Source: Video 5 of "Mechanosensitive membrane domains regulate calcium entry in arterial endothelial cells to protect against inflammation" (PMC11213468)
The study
The authors grow human aortic endothelial cells (HAECs) as confluent monolayers, expose them to controlled laminar flow in perfused chambers, and test how sustained flow affects the cell membrane, calcium signalling and inflammatory state.

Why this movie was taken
It is the high-flow half of a pair comparing two regions of Y-shaped slides, low flow (about 5 dynes/cm2, a separate movie) and high flow (about 20 dynes/cm2, this one). The cells had 48 h of unidirectional laminar flow before imaging, and flow is present during the recording. No drug is listed for this movie. The cells express the calcium reporter GCaMP (green, brighter when intracellular free calcium rises); resting brightness also differs from cell to cell. Single panel, widefield fluorescence, 15 min recording; the methods give one image every 3 s. No clock or flow-direction arrow is seen in the first and last frames. Scale bar 20 µm.

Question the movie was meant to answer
Does calcium change over time in cells under high flow, and if so, in which cells, how often and where within them?

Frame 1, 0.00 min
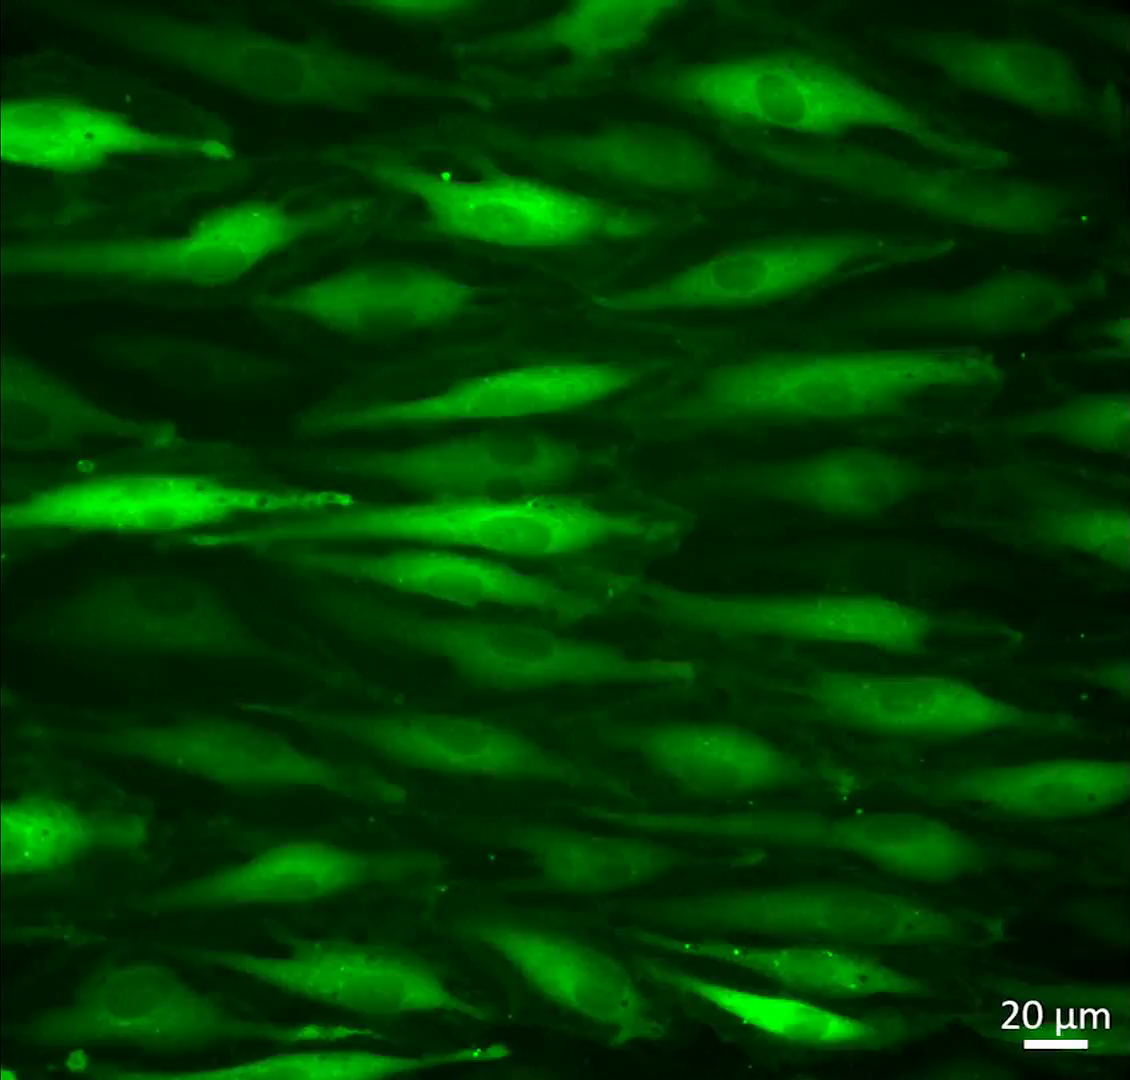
These human aortic endothelial cells model the artery lining, which senses the drag of blood and adjusts vessel tone and inflammatory state. In other endothelial work, shear opens membrane calcium channels such as Piezo1 and, through ATP release, P2X4. Gq-coupled receptors add IP3-driven release from the ER, and pumps then return cytosolic calcium to rest. The resulting pulses can activate eNOS and tend to start at particular membrane regions, often a cell end rich in caveolae. The movie asks whether cells already conditioned to high shear for 48 h still signal this way, or have settled into quiet.

The monolayer looks flow-adapted: most cells are spindle-shaped and share one long axis, presumably that of the flow, and many taper into thin processes, some with brighter tips. GCaMP fills the cytoplasm and is weaker over many nuclei, probably because the reporter is largely excluded from them. Neighbours differ severalfold in brightness, but one frame cannot separate reporter expression and cell thickness from calcium, so the brightest cells are not necessarily active. The dark spaces are probably thin or poorly expressing cells, since the layer was grown confluent. No calcium event can be called yet; each cell's present brightness serves as its own provisional baseline.

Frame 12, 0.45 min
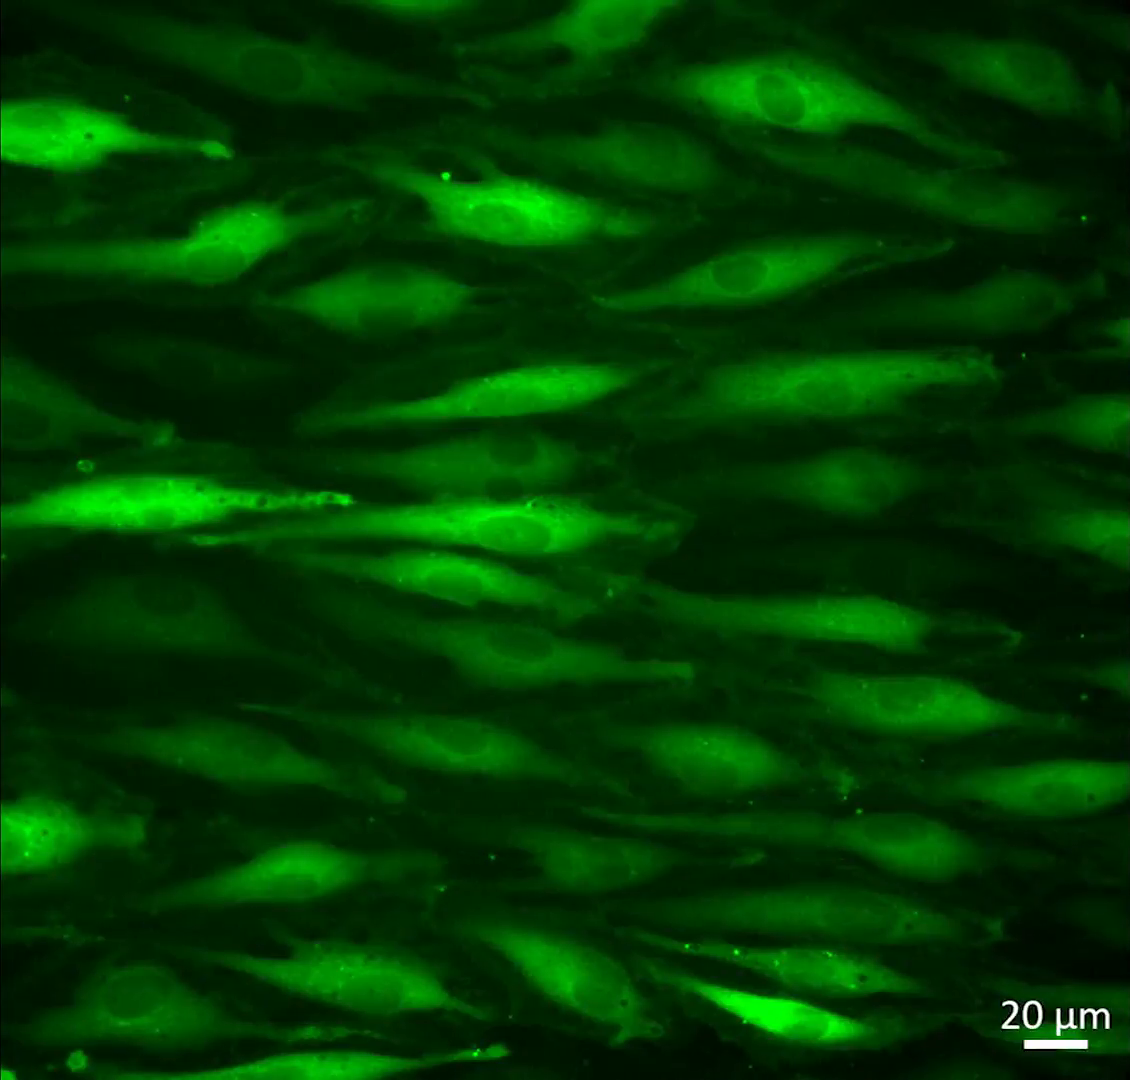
Most of the monolayer holds calcium steady over these 27 s, but one cell near the lower-left edge appears to be ending a local calcium rise. The thin process tapering from the cell with the large nucleus is bright at the start, then from 0.25 min is a quarter to a third dimmer, while the cell body barely changes. The picture refreshes only about every 15 s, so this fall could have taken anything up to that long. Bleaching should have dimmed neighbours as much, and the process keeps its place, so a falling calcium signal is the likeliest reading, though a small focus change at this thin tip is possible. The rise began before recording, so its trigger and full duration are unknown.

Confinement to one cell end suggests brief entry or release there, with pumps and buffers clearing calcium before it spread to the body. Other bright tips persist, so they more likely reflect thickness or trapped reporter. Most bright cells also stay constant, which supports treating their brightness as baseline, although the brightest cell near the lower edge is partly clipped and could not show a further rise.

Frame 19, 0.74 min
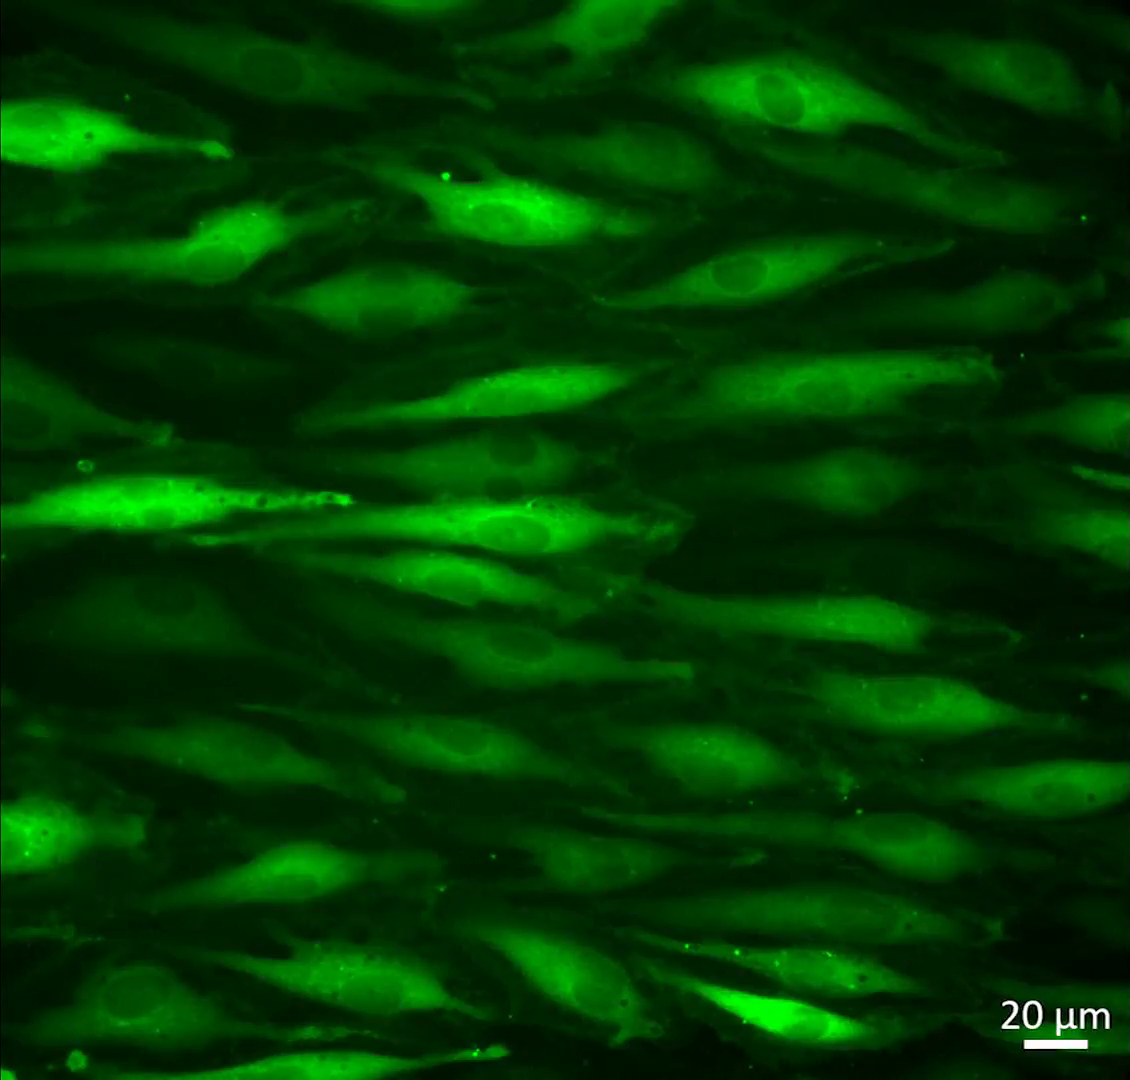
Calcium signalling continues under high flow as brief pulses confined to cell ends, while cell bodies hold their baseline. By 0.50 min a thin, ragged process at the lower-left edge rises about 60% above rest, the tapered tip of a dim cell in the upper part about 50%, and the ragged end of the bright mid-field cell about 40%. All three are lower again by 0.74, with the edge process and the upper tip back at rest. The edge process is not the one whose rise had just ended; that belongs to the large-nucleus cell below it and stays dim. Each pulse was caught in one 15 s refresh, so how fast calcium rose and fell cannot be read, only that it was raised for less than about 30 s. Such brief, local rises fit a sudden opening of membrane channels or IP3 receptors followed by pumping.

At 0.74 two other ends take over: a sharp streak at the right edge roughly doubles in brightness, and the thin process near the left edge that runs to a spindle cell lights up. These sites are far apart with no wave linking them, so they probably fire independently. GCaMP alone cannot tell entry from release.

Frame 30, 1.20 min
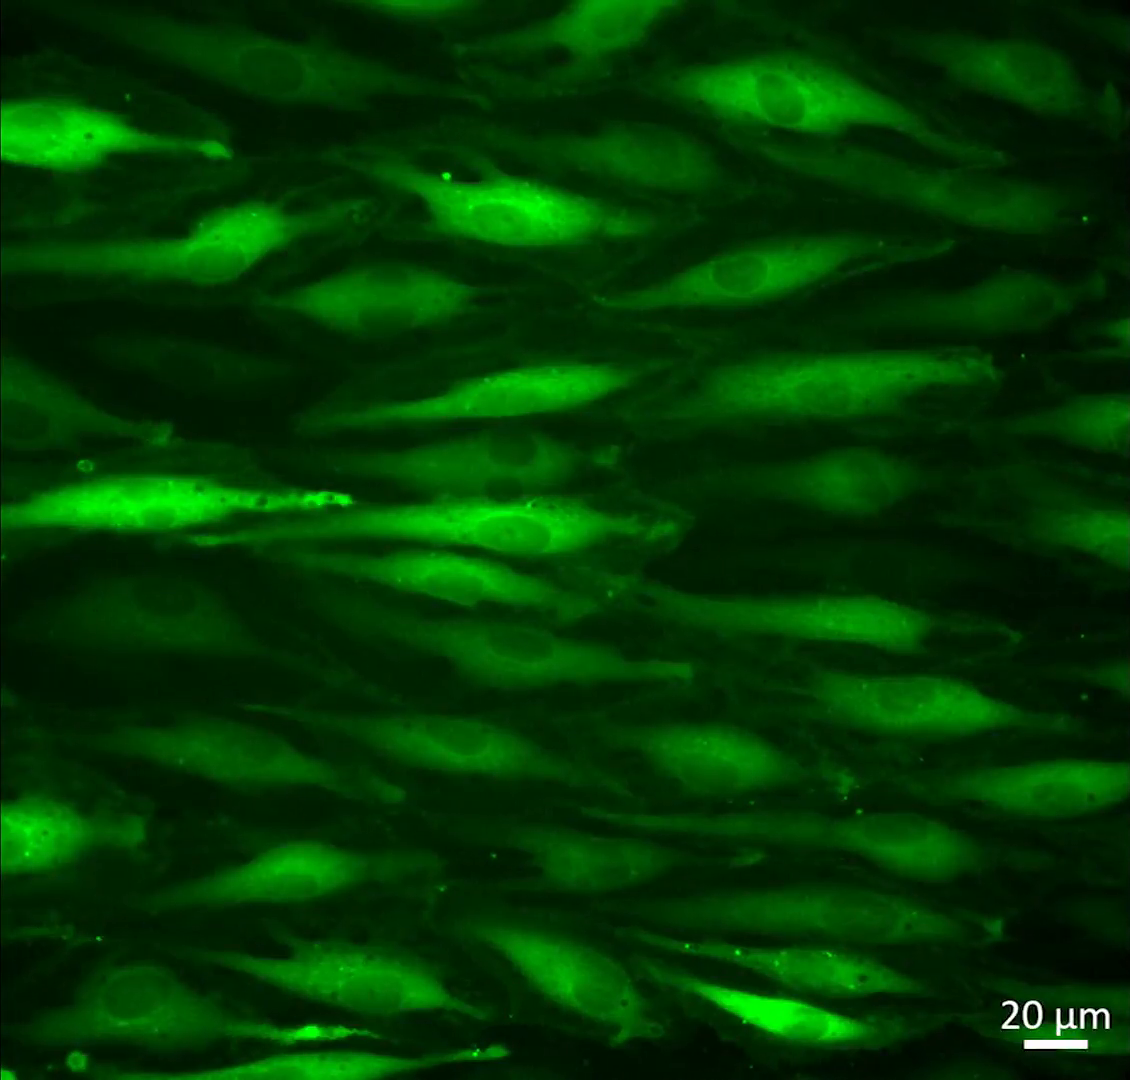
Individual cell ends keep firing independently while cell bodies hold their calcium steady. The right-edge streak and the left-edge patch are both gone by 0.99 min, so each was raised for less than about 30 s before pumps and buffers cleared it.

By 0.99 several new sites are active. The thin process extending from the large-nucleus cell at lower left flares strongly, about doubling in brightness, and the beaded process of the very bright cell at the left rises about 40% at its end. A small patch lights up at the tip of a dim spindle cell near the middle, and a tip at lower right brightens modestly. All are still raised at 1.20, but that is the same 15 s refresh, so it does not show persistence. None visibly raises its cell body. Their matching onset could be coincidence within a 15 s window, since quiet cells lie between them.

These sites are at ends facing the same way along the alignment axis, suggesting polarised channels or release machinery, but upstream or downstream is unknown. The lower-left flare is clearly a separate site from the ragged process at the left edge, which has stayed at rest.

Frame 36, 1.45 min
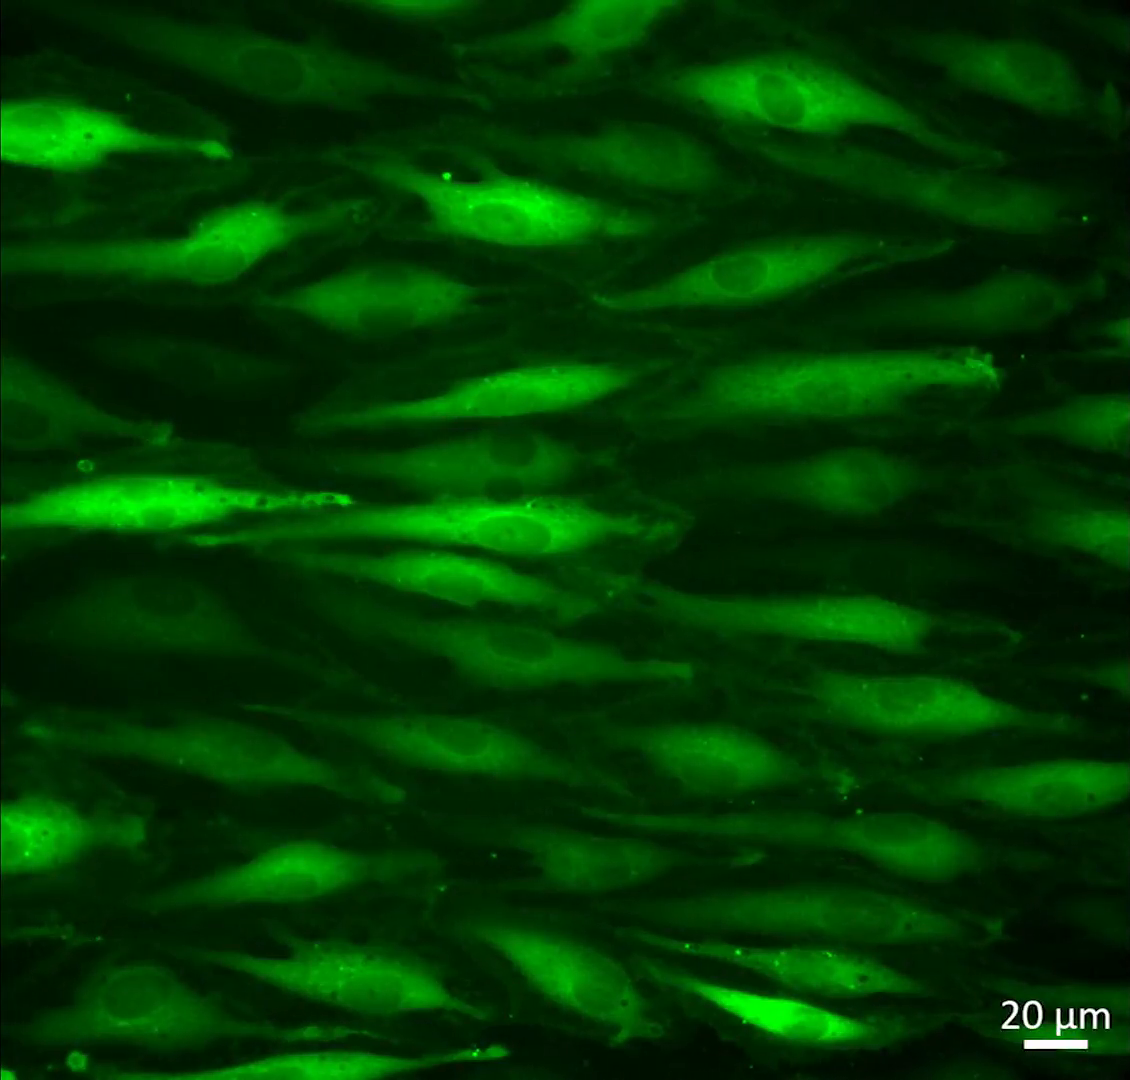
Calcium firing passes to new cell ends as earlier sites recover, while cell bodies stay near baseline. By 1.24 min the large-nucleus cell's process, the mid-field spindle tip, the bright left cell's beaded end and the lower-right tip are all back near rest, so each was raised for less than about 30 s.

In their place the ragged end of a broad cell in the upper right half brightens by about 70%. The signal fills roughly the last 20 µm of the cell and fades out before the body, suggesting local channel opening or release balanced by buffering and pumping. This end faces the same way as most earlier sites, strengthening the case for polarised machinery.

However, the thin process near the left edge, which first lit up at 0.74, also brightens again, by about 70%. The raised signal now runs some 35 µm along the process to the margin of the lower-left spindle cell, so the process most likely belongs to that cell. Its body does not follow. This cell is signalling at the end opposite to the others, so the polarity would be a bias, not a rule.

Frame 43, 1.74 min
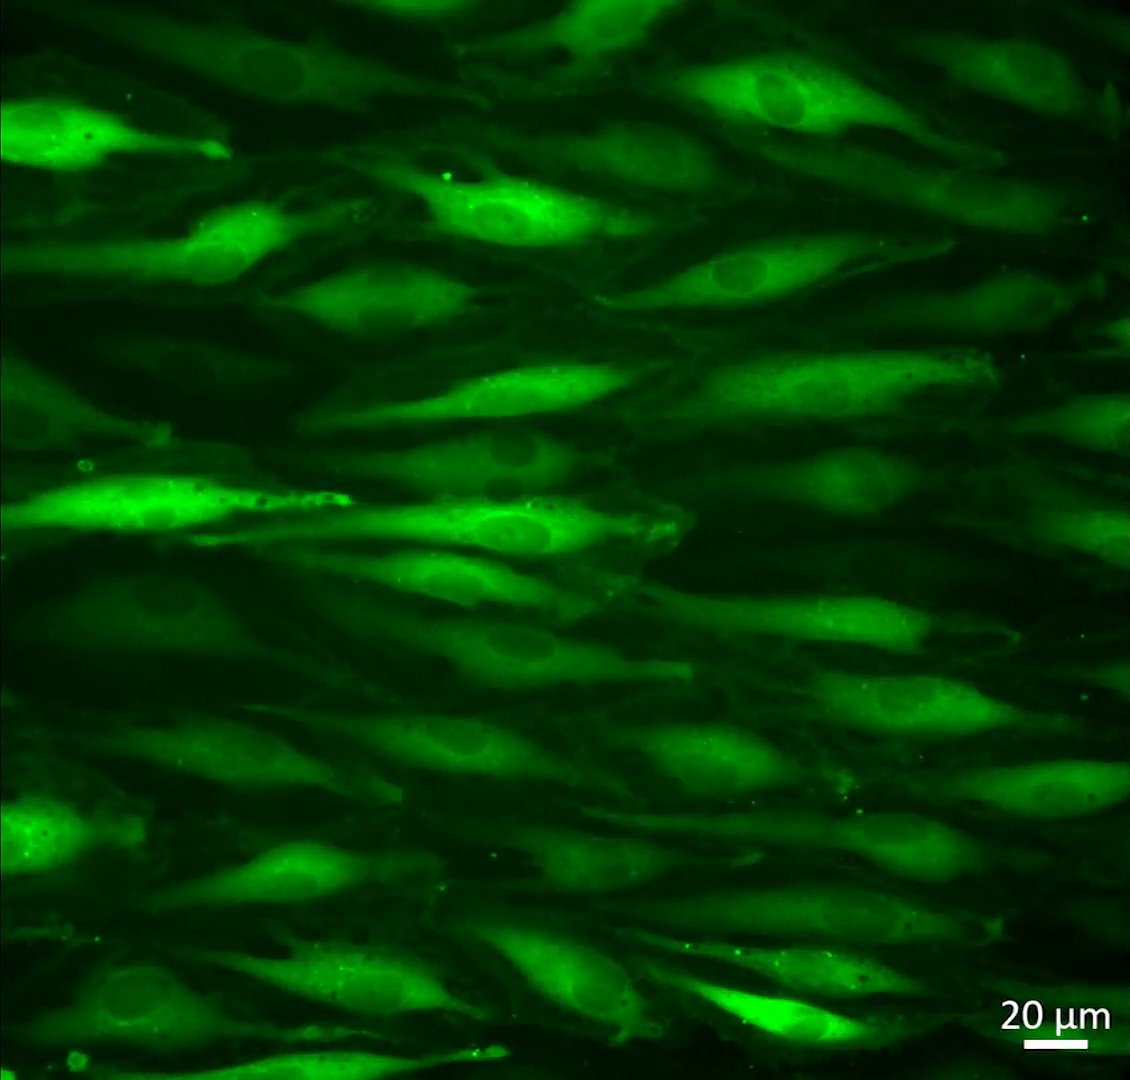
Calcium firing moves to more cell ends while cell bodies hold near baseline. By 1.49 min the upper-right broad cell has lost its tip flare and the thin left-edge process has dimmed. Meanwhile, the blunt tip of a dim cell at the left edge and the right-facing tip of the lower-left spindle cell each rise about 60%, and the ragged end of the bright mid-field cell about 45%. The blunt tip and the mid-field end had already risen near 0.50, so both are reused. The first two have dimmed by 1.74, while the mid-field end is still raised at about two thirds of its peak. Seen in two successive refreshes, its pulse lasted at least 15 s.

All three ends face the direction of most earlier sites, so polarised channels or release machinery look more likely. The lower-left spindle cell has fired at both ends in turn, the opposite end at 1.24 and this one at 1.49. No brightening crosses its body, so separate local sources fit better than a travelling wave, although a wave faster than the 15 s refresh could be missed. The shared onsets and offsets also reflect that refresh and do not show that cells fire together.

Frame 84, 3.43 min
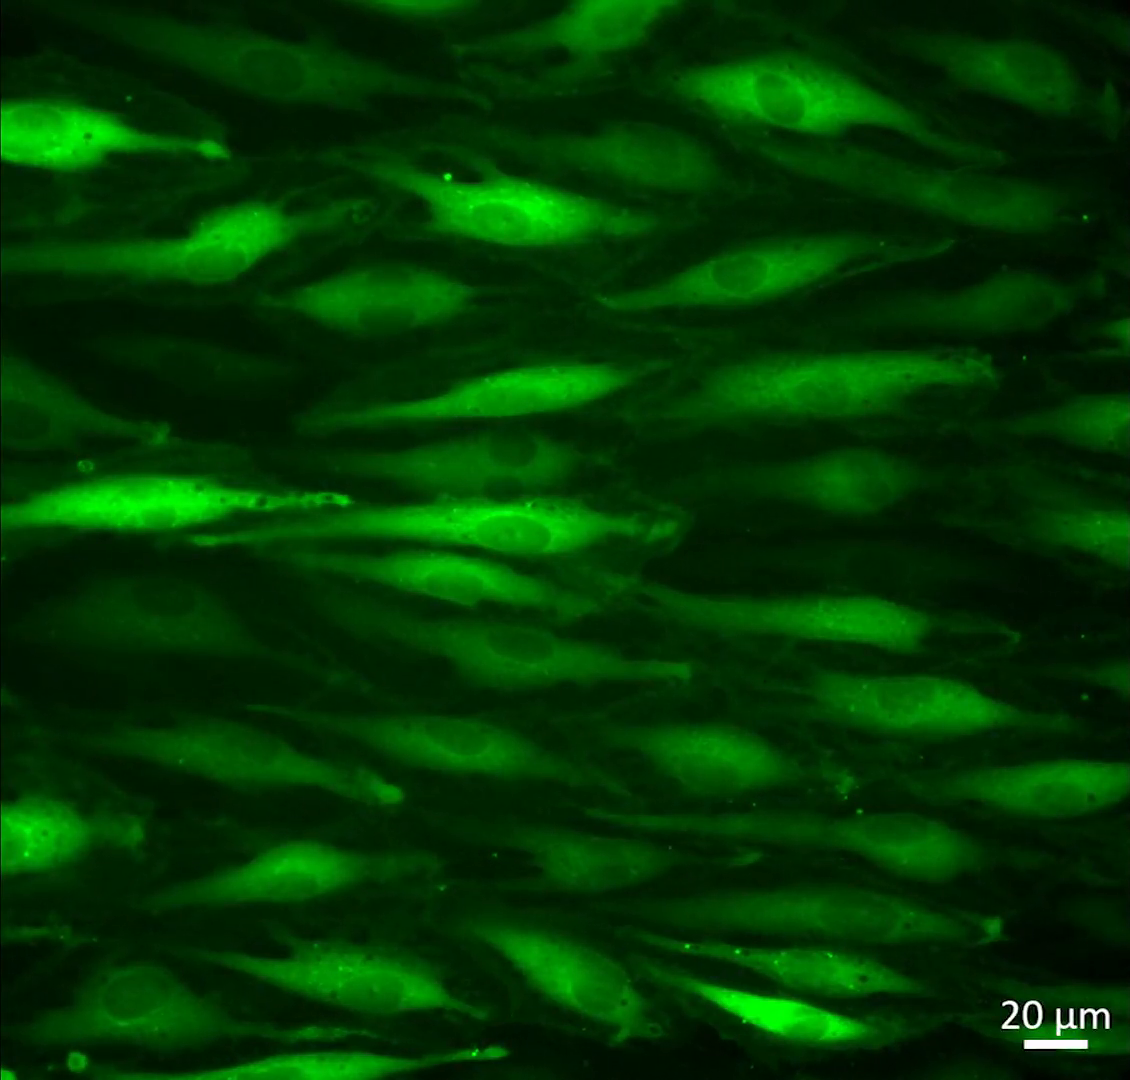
The endothelial cells keep signalling through isolated pulses at cell ends, and more than three minutes in, none has developed into a whole-cell calcium rise. The ragged end of the bright mid-field cell recovers by 1.98 min, just as the process beside the large-nucleus cell flares again, about 70% above rest, at the site that fired at 0.99. Smaller pulses follow near 2.48 at the dim upper cell's tip and the left-edge cell's blunt tip, and around 2.98 no end is clearly active.

By 3.22 the right-facing tip of the lower-left spindle cell fires again, the end last active at 1.49. The rise reaches roughly 25 µm back along the taper without raising the body, as expected if buffers and pumps limit calcium spread from a source at the tip. The lower-right tip, which rose modestly at 0.99, brightens by about 60% at the same refresh, so that end is also a repeating site. All these ends face the favoured direction, further supporting a polarised concentration of channels or release machinery.

